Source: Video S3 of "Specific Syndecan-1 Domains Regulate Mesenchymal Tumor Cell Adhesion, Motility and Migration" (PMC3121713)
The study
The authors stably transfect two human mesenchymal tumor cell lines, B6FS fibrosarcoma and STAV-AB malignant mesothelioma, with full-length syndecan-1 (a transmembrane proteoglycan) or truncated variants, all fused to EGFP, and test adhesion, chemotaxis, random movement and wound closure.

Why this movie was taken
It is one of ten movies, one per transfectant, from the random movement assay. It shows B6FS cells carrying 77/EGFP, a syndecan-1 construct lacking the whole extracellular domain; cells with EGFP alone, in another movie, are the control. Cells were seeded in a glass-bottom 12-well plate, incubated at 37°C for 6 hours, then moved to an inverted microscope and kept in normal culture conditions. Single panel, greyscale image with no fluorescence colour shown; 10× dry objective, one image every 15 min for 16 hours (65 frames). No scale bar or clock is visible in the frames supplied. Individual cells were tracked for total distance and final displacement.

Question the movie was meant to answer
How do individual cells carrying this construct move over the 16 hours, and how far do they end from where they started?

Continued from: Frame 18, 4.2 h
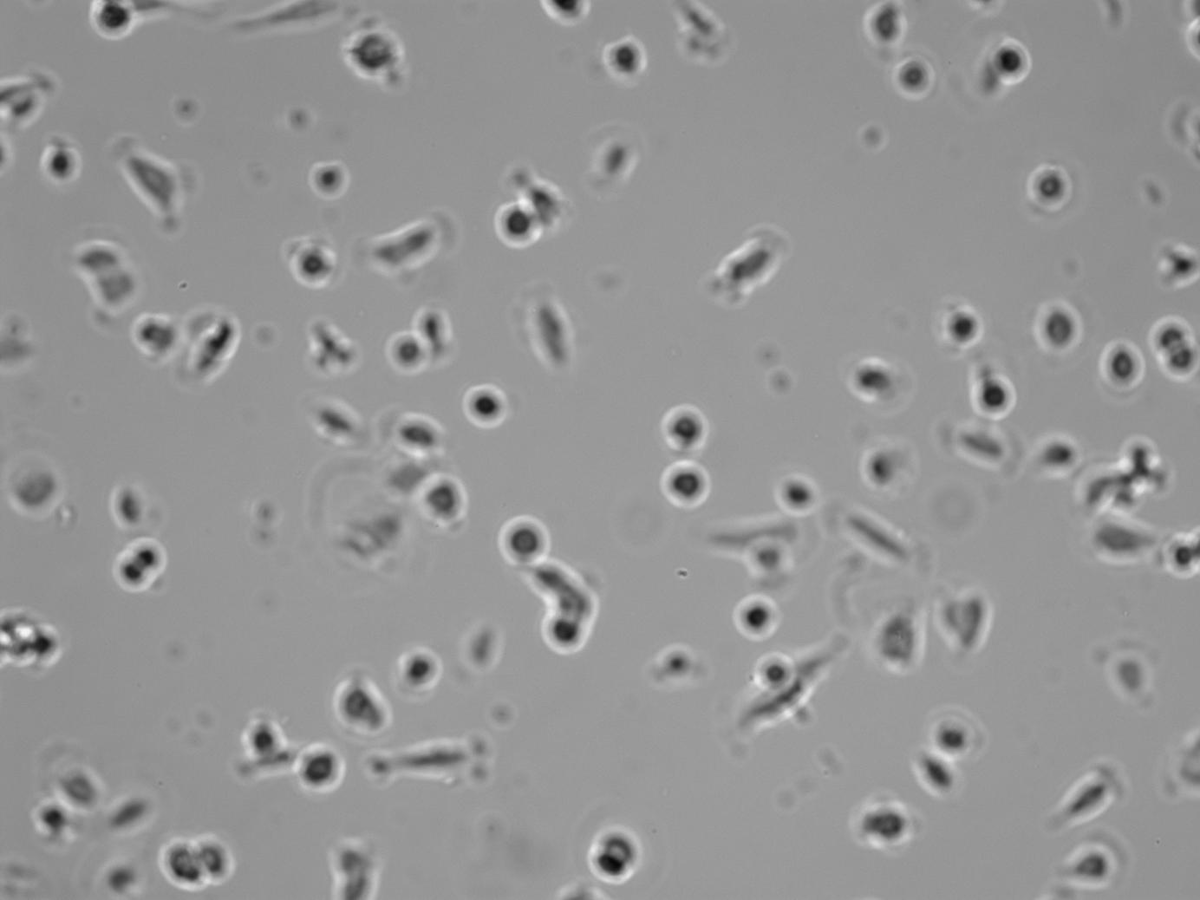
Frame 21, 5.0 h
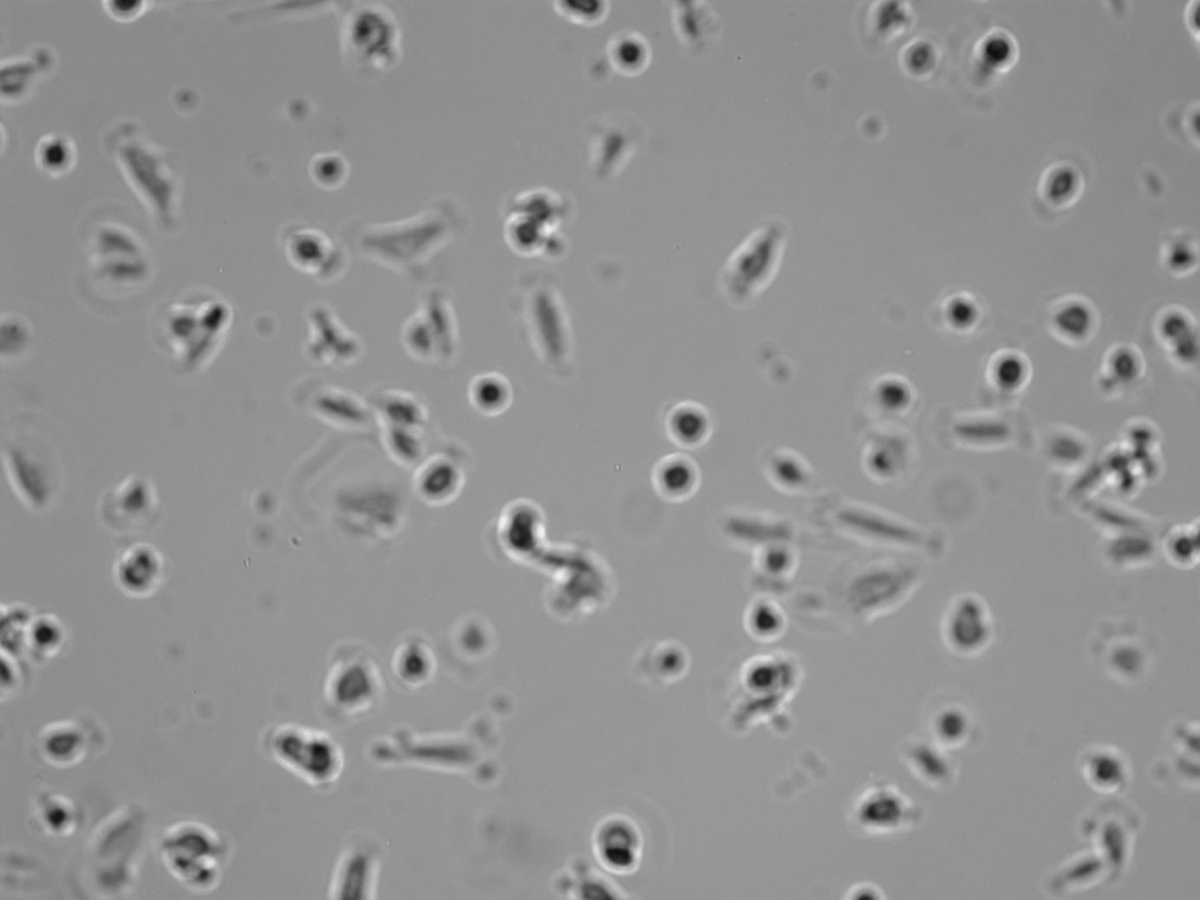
Polarity is now producing some real translocation, though it stays short. Right of centre, the cell with a broad curved lamella swings its thick body into that sheet and shifts by about a body length, drawing in the sheet's rim and ending elongated. Actin probably pushed out and anchored the sheet first, then myosin contraction moved the body. Its neighbour contracts into a compact, two-lobed body without a clear division. At the left edge, a faint round cell becomes wedge-shaped by 4.5 h and a spindle by 5.0 h, breaking its symmetry almost in place.

Grip is lost elsewhere: the long spindle at lower centre, with a round cell on it, collapses into an irregular mass.

Contacts are also remodelling. The central sphere elongates toward its lobed partner, leaving a thin link, while two lower-left cells draw into one outline. The flat cell below the right-hand cluster resolves into two parallel bodies; without visible rounding, separation of overlapping cells seems likelier than mitosis. Left of top centre, a round cell and the lumpy neighbour it has touched since 1.8 h look like an equal pair at 4.5 h and a multilobed mass by 5.0 h. They met by contact, so blebbing fits better than daughters.

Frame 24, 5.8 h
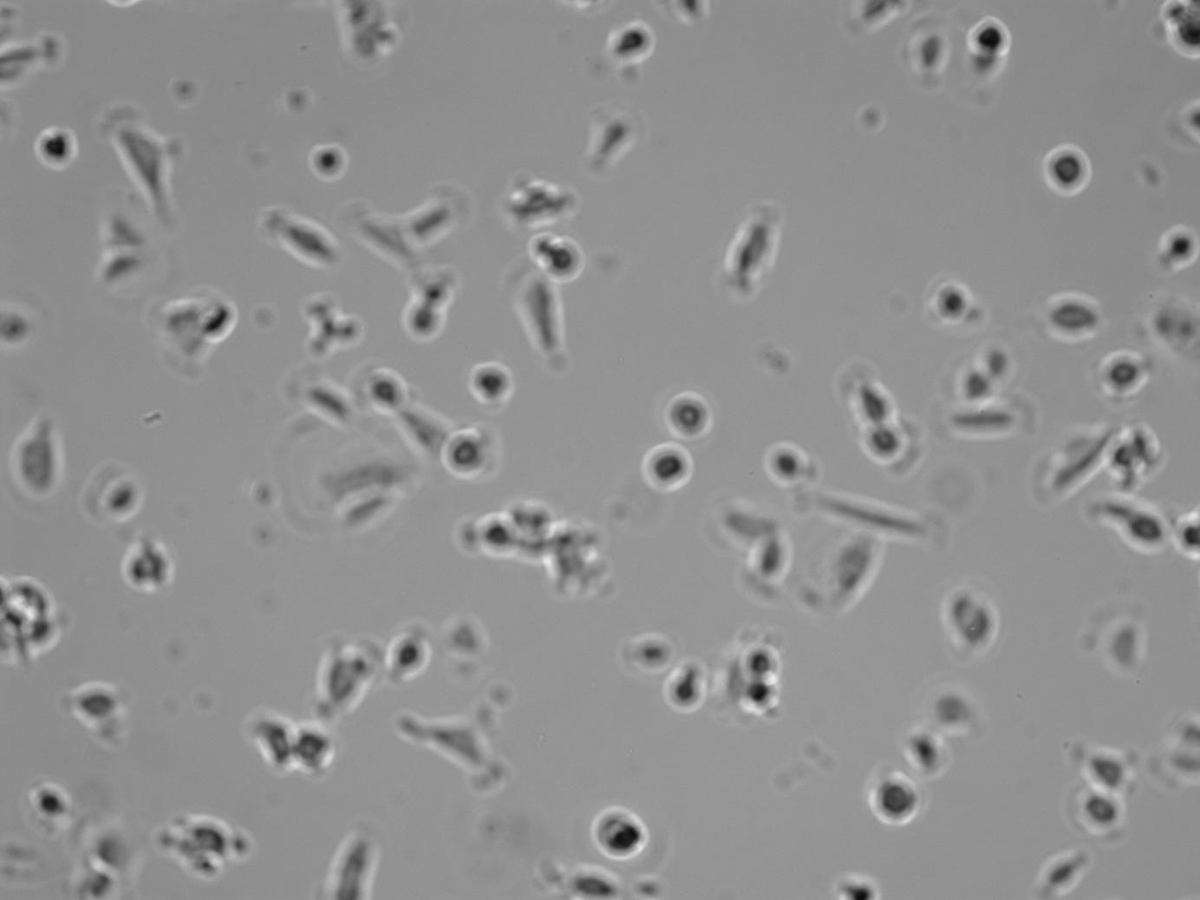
Vigorous surface blebbing is now breaking up some cell outlines, while others divide or polarise. The central cell, drawn out toward its partner, keeps a smooth surface through 5.2 h, then becomes knobbly like it and remains so; this weakens my reading of purposeful elongation. Its cortex is probably contracting and locally tearing from the membrane; early death would fit, as would blebbing during failed spreading.

Left of top centre, the round cell leaves the multilobed mass by 5.2 h, moving nearly two cell diameters without a visible protrusion, and settles against a spindle's end. Such a step suggests rolling, so these cells were only loosely joined.

Right of centre, a round cell develops a small lobe at 5.2 h, forms two touching bodies by 5.5 h, and these start losing their roundness beside a spindle by 5.8 h, as expected for mitosis followed by daughter respreading. At upper left, a compact cell lengthens into a spindle almost in place, regaining polarity.

Below the right-hand cluster, a round cell probably makes two successive steps of about a cell width or more, again without protrusions, before elongating. The lower-centre cell retracts its narrow end with little advance at its broad end.

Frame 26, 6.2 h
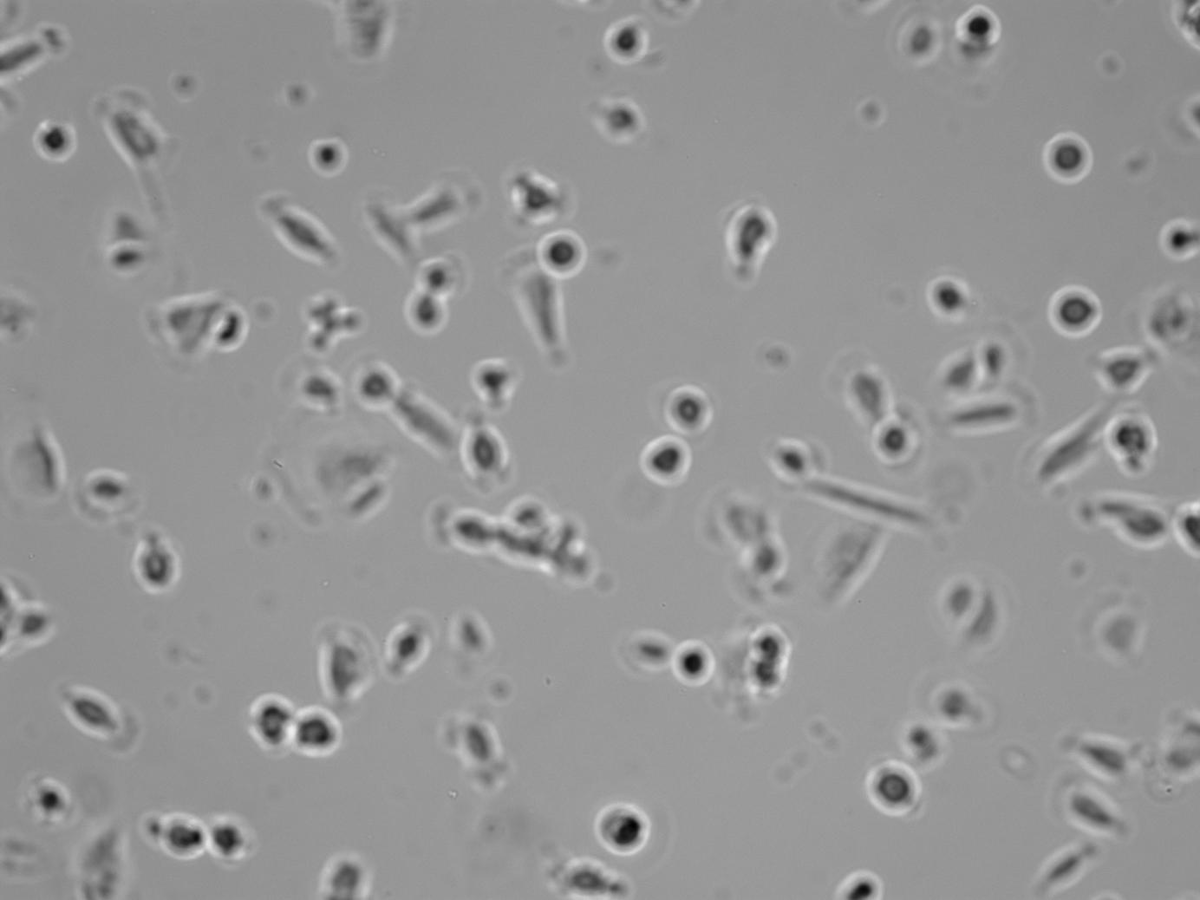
Surface blebbing is now subsiding in several cells, so in those it was reversible and not a sign of death, although other clusters stay knobbly. The central mass draws out into a longer chain whose left cell becomes smooth and elongated while the rest remains lobed, which weakens my early-death option for that cell at least. The knobbly cell above the central spindle is a smooth sphere by 6.0 h, and the lobed masses at lower left and the left edge resolve into discrete paired bodies. Their cortex has probably reattached to the membrane, as expected after cytokinesis or during respreading; two touching cells at lower right also lengthen.

Polarity gives a little travel. At upper left a spindle's body advances toward its broad end, by less than its own length, while the rear thins into a tail, the pattern of true crawling with slow rear release. The lower-centre cell instead drops its arms between 6.0 and 6.2 h and becomes a compact oval, probably by contraction after adhesion failure.

An oval cell at right rounds into a refractile sphere by 6.2 h, perhaps entering mitosis.

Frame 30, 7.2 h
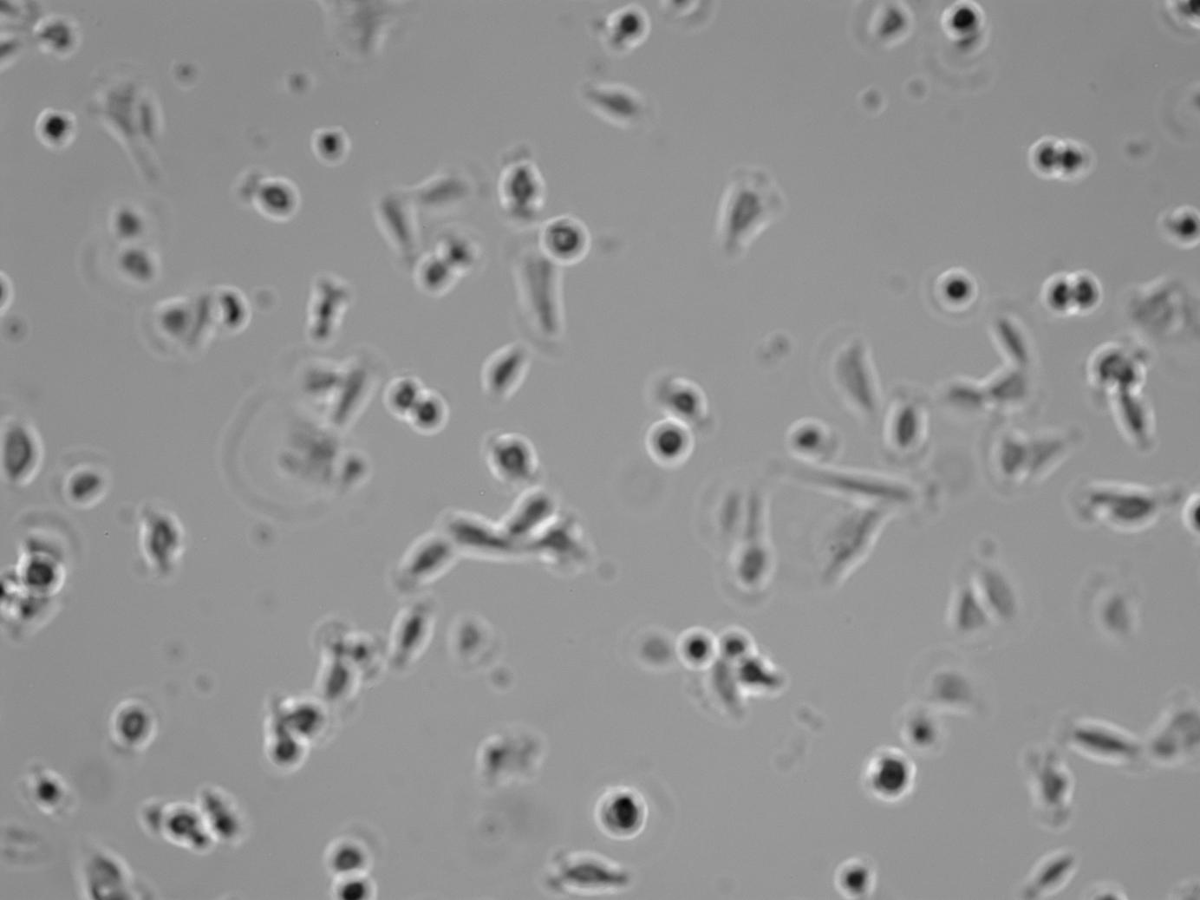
Mitotic rounding and cleavage are now visible from start to finish in one cell. Left of centre, a spindle releases its grip and becomes a smooth sphere by 6.5 h, stays round through 7.0 h, and is two touching, equal bodies at 7.2 h: fast cortical rounding, a roughly 45-minute hold, then furrowing within one interval. At right, two refractile spheres also become pairs, the upper by 6.5 h and the lower by 7.0 h. The upper pair looks like one dark body at 7.0 h and two again at 7.2 h, so a weakly held pair can probably turn end-on; a single outline need not mean that a furrow has failed.

Beside the new left-of-centre pair, a flat cell spreads a broad, curved lamella, probably by actin growth, but its thick body hardly follows, so protrusion is outpacing translocation. The central chain resolves further into smooth, elongated cells, with its left cell extending outward.

Blebbing is episodic, since the paired bodies at lower left and the left edge have become lobed again. The lower-centre cell rebuilds a tail, then drops it by 7.2 h, while the upper-left crawler flattens with little further advance.

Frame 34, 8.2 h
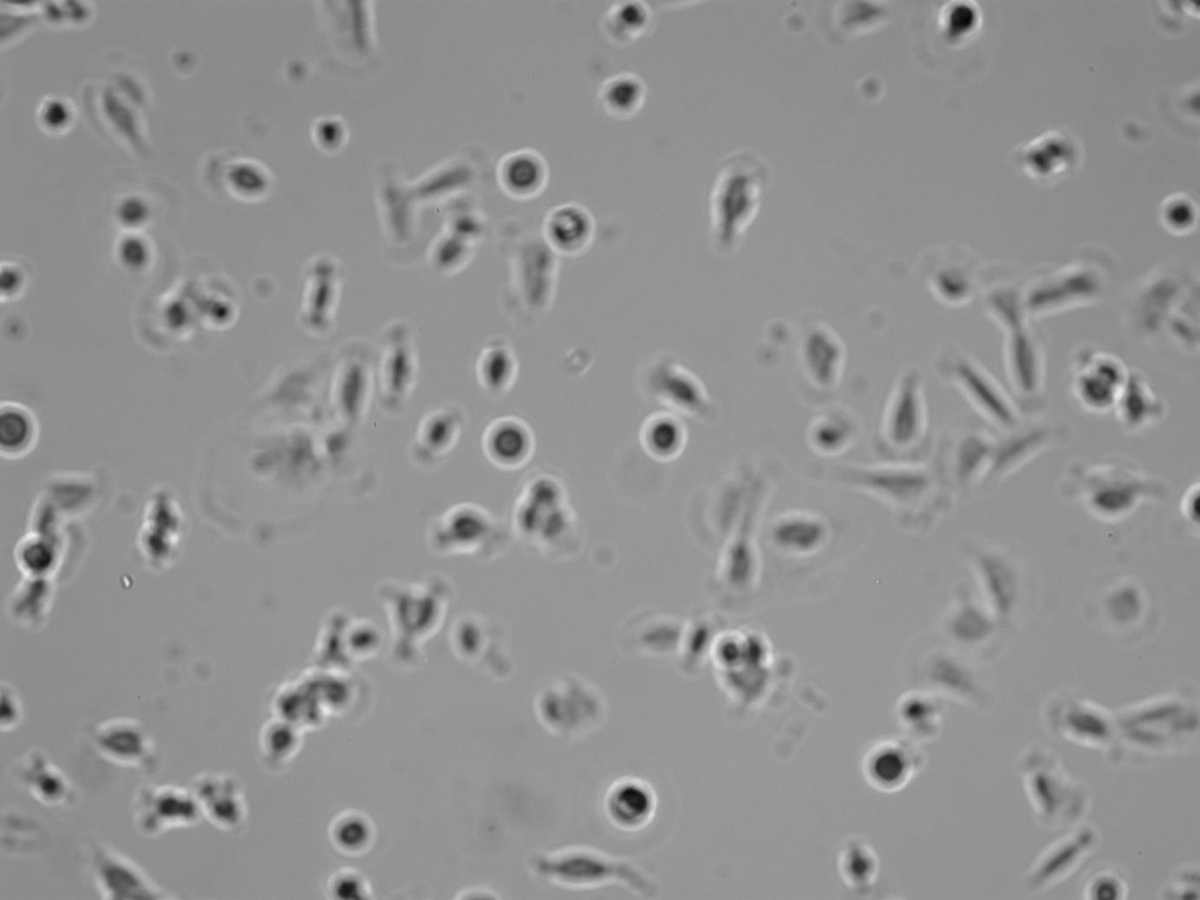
Daughter cells from a division are now separating and regaining polarity. The pair left of centre stays together through 7.5 h, parts by 7.8 h, and by 8.2 h one daughter is a spindle more than a cell length from its compact sister. Renewed adhesion and traction probably pull them apart, giving real displacement. At right, the lower new pair instead elongates within one outline, while the upper one turns lumpy.

Cell contacts are also breaking. The central chain holds until 7.5 h, then by 7.8 h its middle cell has recoiled into a free oval, its left cell has joined the spindle below, and its right cells have bunched together. Weak junctions probably gave way under contraction; the later lobing of the bunch again shows that smoothing was temporary.

Mitotic entry probably continues: the cell above the chain is a smooth sphere by 7.8 h, and others near the top and at the left edge by 8.0 h, all still undivided. Right of centre, a broad cell withdraws its sheet and becomes a compact oval, shifting by about a body length through retraction.

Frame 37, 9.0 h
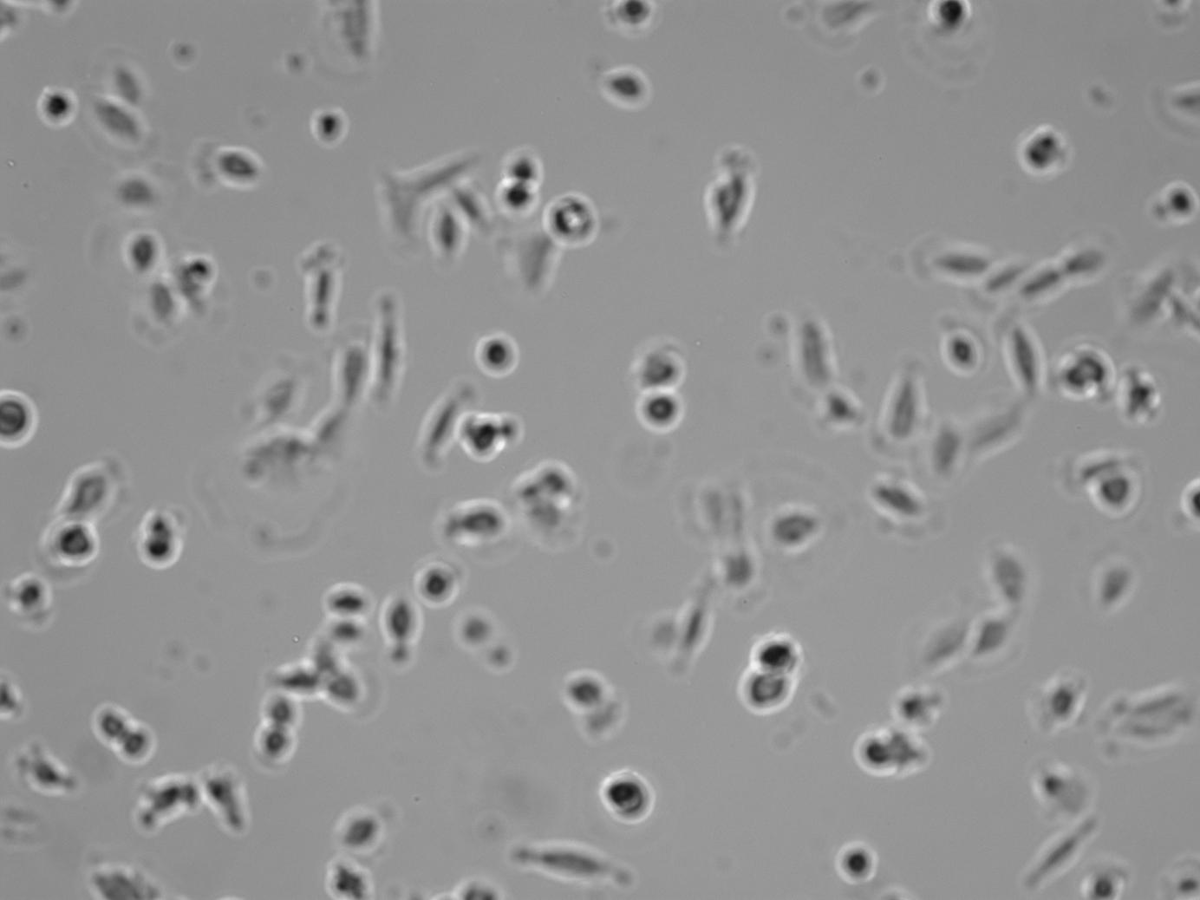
Several rounded cells now reach cleavage, supporting my earlier guesses of mitotic entry. The sphere near the top of the left-central group becomes two touching bodies by 8.8 h. An oval cell at lower left rounds by 8.5 h, holds through 8.8 h and is a pair at 9.0 h, a fast sequence like the one seen earlier. The smooth sphere left of centre slightly lengthens at 8.8 h, then turns lobed by 9.0 h; cleavage with cortical blebbing is likely, though daughters are not yet distinct. The sphere at lower right also becomes lobed by 8.8 h.

Grip is remodelled in both directions. A compact cell left of centre, probably the sister of the spindle daughter, stretches into a spindle itself, and a round cell at upper right spreads into line with its neighbours. Meanwhile spindles in the centre and at right shorten into compact bodies by 8.5 h, probably through contraction. Below centre, the lobed mass resolves into two bodies. Most of this happens nearly in place, adding little displacement.

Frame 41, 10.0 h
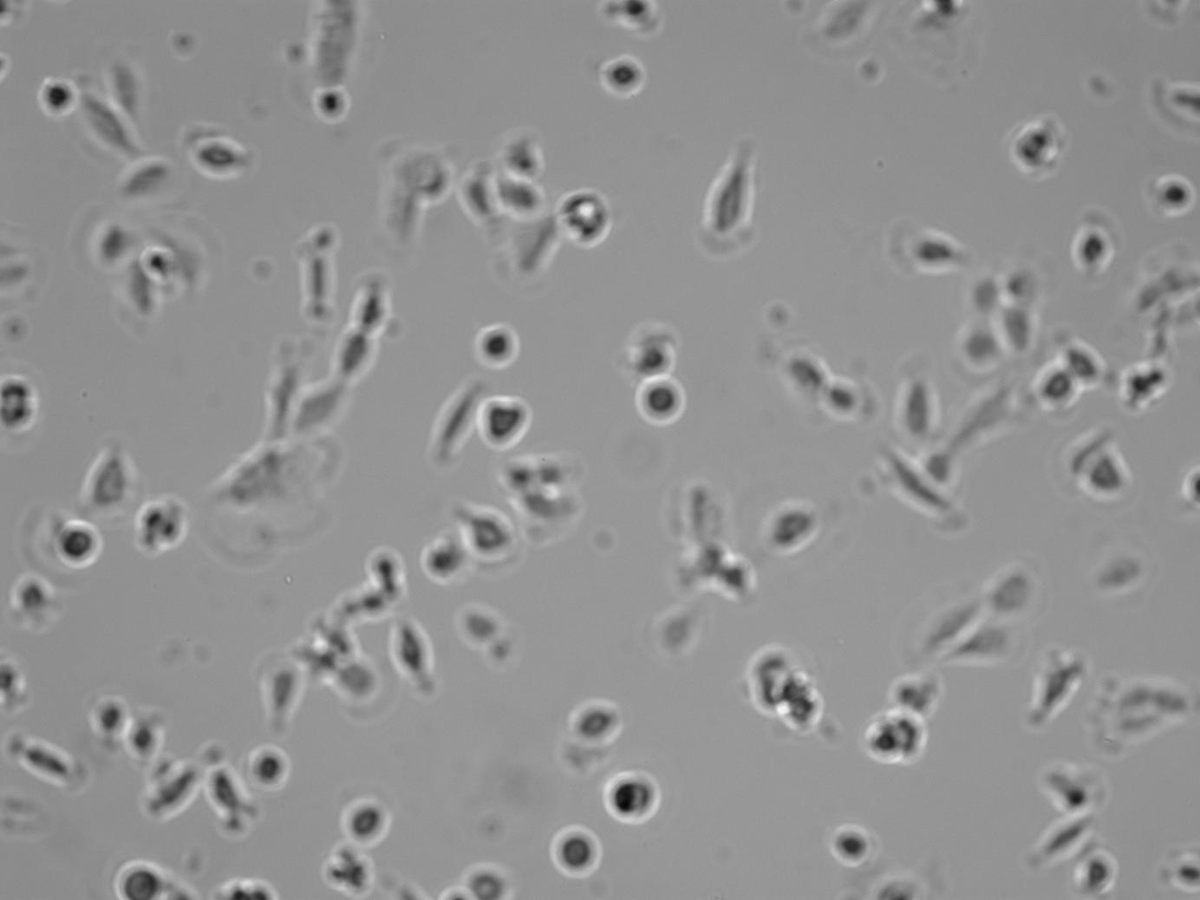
Traction and rear release now produce one of the clearer individual steps. Below centre, a spindle holds through 9.2 h, becomes an oval by 9.5 h, and by 9.8 h lies flat against the neighbour its thin front end had pointed at, having moved about half its stretched length. Adhesions probably failed at its rear while the front stayed anchored, so contraction carried it forward. By 10.0 h the two form a lobed cluster, which may stop further travel.

Division continues: the left-edge sphere becomes two-bodied by 9.5 h, supporting mitotic entry, and the new lower-left pair separates. The lower-centre spindle shortens by 9.5 h and is a sphere by 9.8 h, perhaps entering mitosis. Left of centre, however, the cell I thought was cleaving shows two equal halves at 9.2 h, one peanut-shaped outline at 9.5 h and one compact body by 9.8 h. A regressed furrow now fits well, although daughters turning end-on could look the same.

The upper-right chain breaks apart from 9.5 h, and its cells shorten as contacts yield, probably to contraction. Below it and left, a large round pair becomes strongly blebbed.

